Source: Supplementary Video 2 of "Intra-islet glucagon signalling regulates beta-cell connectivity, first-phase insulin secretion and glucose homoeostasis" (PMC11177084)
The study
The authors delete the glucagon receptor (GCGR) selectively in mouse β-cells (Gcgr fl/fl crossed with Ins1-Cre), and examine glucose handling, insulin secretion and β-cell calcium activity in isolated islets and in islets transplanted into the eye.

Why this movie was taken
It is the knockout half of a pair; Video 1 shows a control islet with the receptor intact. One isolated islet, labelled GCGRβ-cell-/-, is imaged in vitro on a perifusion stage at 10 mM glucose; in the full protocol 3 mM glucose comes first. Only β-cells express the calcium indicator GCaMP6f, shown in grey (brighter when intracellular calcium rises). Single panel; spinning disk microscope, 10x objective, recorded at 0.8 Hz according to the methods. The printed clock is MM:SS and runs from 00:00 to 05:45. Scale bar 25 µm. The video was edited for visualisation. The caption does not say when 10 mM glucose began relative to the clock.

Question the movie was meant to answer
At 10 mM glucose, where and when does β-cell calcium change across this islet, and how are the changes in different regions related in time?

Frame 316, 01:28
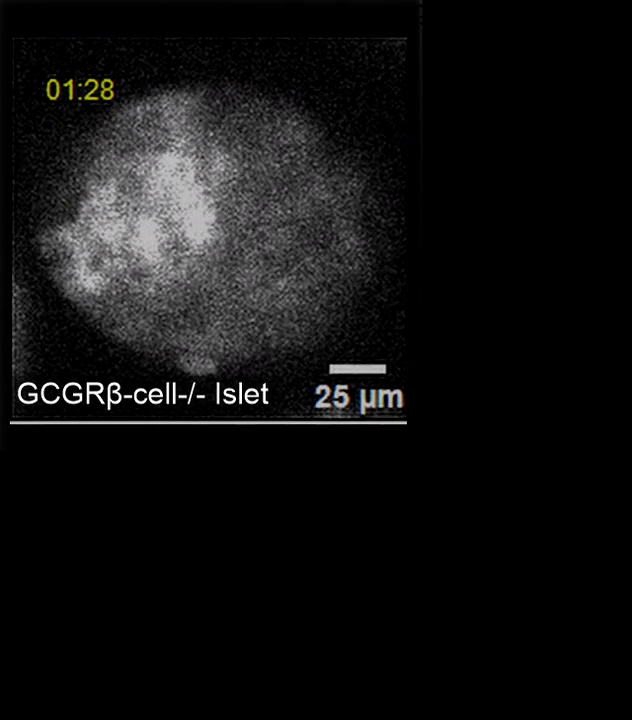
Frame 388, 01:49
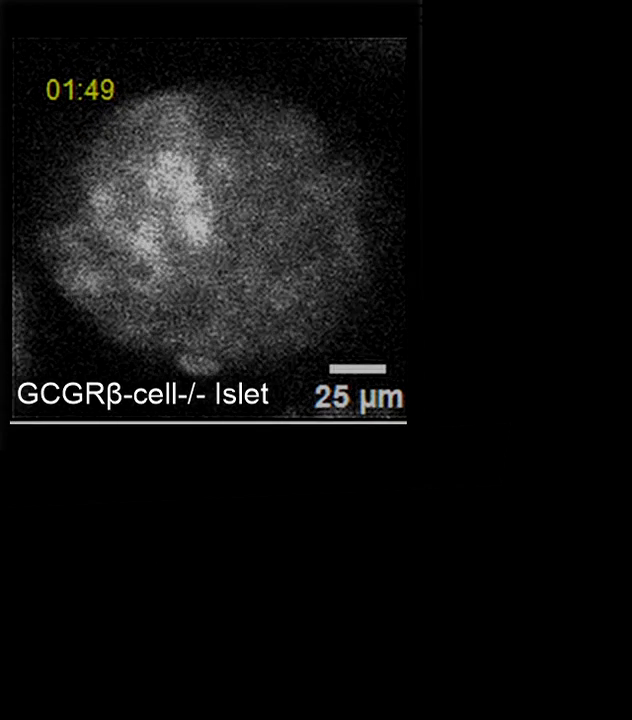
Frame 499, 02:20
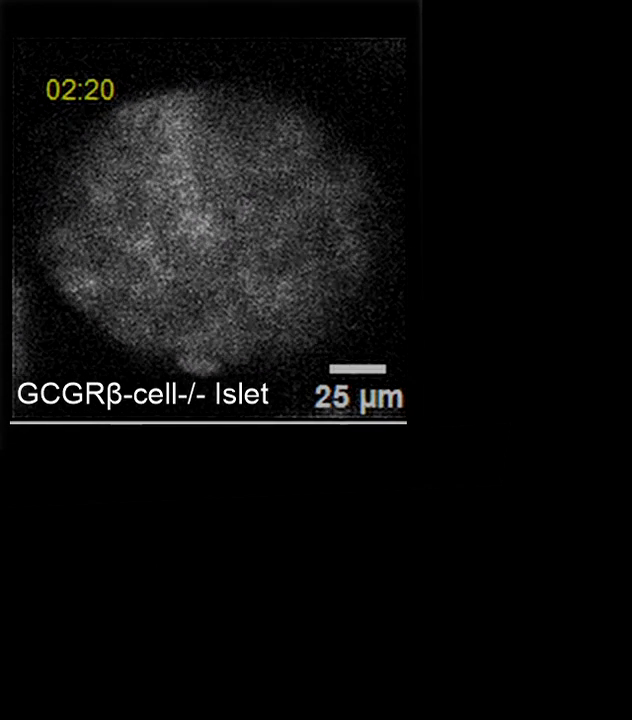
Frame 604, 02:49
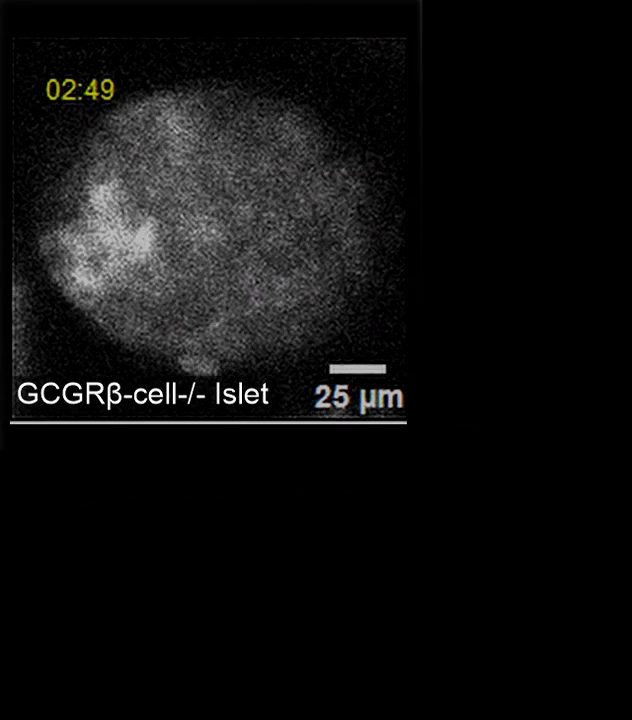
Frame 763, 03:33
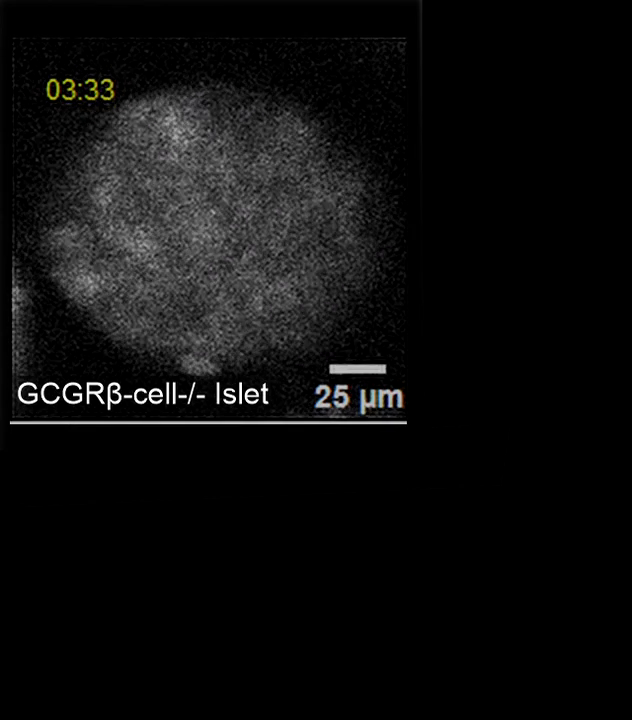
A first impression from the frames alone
The strongest cells change between pulses: the outer core saturates in the first rise but is a weak participant later. Seen: in the first rise (01:19-01:38) the outer core is among the brightest tissue and reaches the display ceiling. During the third rise (03:52-04:06) that tissue is only moderate, while the leading cluster, weak in the first rise, saturates. At 05:06 and 05:31 the outer core is clearly dimmer than the neighbouring leading cluster and strip. The deep core stays strong in the later rises. The unmoving standing cluster at the opposite margin argues against large lateral drift. Inference: the active subnetwork is rearranged between cycles, and cells do not keep a fixed rank of activity. Prolonged first activity may leave the outer core less excitable (more K-ATP current, ER or metabolic recovery), or the neighbours may become more excitable. The earlier notes treat the core as one unit and miss this.

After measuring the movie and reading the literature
One islet patch loses rank in later pulses
In this one knockout islet, a small patch that was among the brightest in the first calcium pulse was silent in the second and outranked by its neighbours in the next two, mostly because the neighbours rose; successive islet waves that differ in path and size are already well described.

Three tests the finding needs cannot be run: per-cell ranks in raw data, a z-stack, and a second knockout islet. What follows describes one islet and four events.

Beta cells are electrically coupled, and at stimulatory glucose calcium rises in waves. Does the same tissue stay strongest from wave to wave? Here it does not. In event 1 the outer core stands at the 96th percentile of islet brightness and the leading cluster at the 78th. In event 2 both are silent while the left side fires. In events 3 and 4 the leading cluster is at the 97th and 96th, the outer core at the 77th and 63rd. The outer core's rank falls in 25 of 25 shifted boxes.

The reader's wording needs narrowing. The outer core still reaches 94% of its event 1 level in event 3, and its fall there is not robust (16 of 25 boxes). Only 11 of 171 early-active blocks are dimmer in event 4 than in event 1. Rank is lost mainly because neighbours rise. Even the event 4 fall may be timing: the patch was still climbing at 1.26 levels/s when that event ended.

Clipping works against the effect, lateral drift is at most 1 px and quiet brightness does not fall. Focus change is not excluded: texture drifts gradually, and centre patterns match only 0.51-0.57 between event 1 and events 3-4.

The control, one islet for 54 s, is 96-100% active in every pulse, with pulse correlations 0.69-0.83. Five of six knockout pairs lie below that range, one inside it. Control increment ranks are not fixed either (8-12 of 53 top blocks kept from pulse 1). This is no genotype test.

The best explanation is ordinary: successive waves recruit different and then larger territories (80 of 171 early-active blocks sit out event 2; none sit out events 3 or 4), with changing starting points. Fig. 2B appears to show this islet with these territories. Progressive recruitment, variable sources and about 60% retention of early-phase and high-degree cells (the nearest paper) are published. What is left is a regional amplitude description in one islet.

Mechanism is untested. Simple refractoriness is contradicted by the deep core, active longer in event 1 (85 s against 74 s) yet keeping its rank.

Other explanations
1) Slow focus (z) change; about 15%, not excluded. For: static texture correlation with the first frames falls (lower tissue 0.91 to 0.76, right lower 0.90 to 0.61, upper-left edge 0.89 to 0.56). Against: left patterns correlate 0.83-0.89 between events at 0-1 px; the fixed bright body keeps brightness (64-68). The centre is weaker: only 0.51 (1-3) and 0.57 (1-4), which fits either real rearrangement or focus change.

2) Event 4 ends before the late-rising outer core finishes; about 25% as a contributor to its event 4 fall. For: at its event 4 peak it is still rising at 1.26 levels/s, against 0.38-0.64 for three other regions. Against: it was also rising at 1.32/s at its event 1 peak, and in event 3 the slope was 0.56/s. This makes timing, not weakness, a live reading of event 4.

3) Display clipping; about 3%. Outer-core clipping is greatest in event 1, which hides part of its fall; the leading cluster's event 1 value is unclipped.

4) Bleaching; about 3%. Quiet outer-core brightness 75, 99, 82, 110, 95 does not decline.

5) Haze raising the leading cluster; about 5% as full cause. Inert tissue rises 64 to 88, but the cluster is an early, separate focus of event 3.

6) Refractoriness after long activity; untested, and its simple form is contradicted. Time above 110 levels in event 1: outer core 74 s, deep core 85 s, yet the deep core keeps its rank.

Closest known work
Nearest: PMC11820133 (opened, passages): 3D islet imaging; early-phase and high-degree cells show about 60% retention between oscillations and the wave axis rotates. Same: roles change from one oscillation to the next. Differs: ranks phase and network degree, not regional amplitude, and not in GCGR-deleted islets.

PMC11177084 (source, opened): Fig. 2B shows the differing territories, without ranks.
PMC5743929 (opened, passages): mouse islets at 8 mM glucose; progressive recruitment from small clusters to global waves. Differs: normal tissue, no amplitude ranks.
PMC6624746 (opened, passages): waves not always from the same source or through the whole syncytium.
PMC8139480 (opened, passages): variable paths and initiators in glucose alone.
PMC10027448 (opened, passages): persistence of hubs and initiators; only waves with >45% of cells.
PMC9506623 (opened, passages): first responders differ from second-phase leaders and hubs.
PMC11996457 (abstract only): leaders and hubs stable over days in vivo.

Left as new: only the description of one patch losing amplitude rank across four partial waves in one GCGR-deleted islet. The search covered titles and abstracts only.

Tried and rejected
Whole-frame phase correlation was dominated by burnt-in text; replaced by text-free registration with an imposed-shift control. Raw peak dF/F overstated similarity of events 1 and 2 (0.83) because of the event 1 tail; increments gave 0.41. The control split-half in a check used wrong frame indices; redone correctly it is 0.94-1.0. Increment top-10% retention was set aside as evidence of a difference: it is low in the control's pulse 1 pairs too (8-12 of 53). Correlations within event-1-active tissue range from -0.22 to 0.74 (2-4) and are confounded by clipping and unequal troughs. 'Long activation leads to later weakness' fails on the deep core. Absolute weakening in event 3 was dropped as not robust (16 of 25 box positions, 3 of 171 blocks).

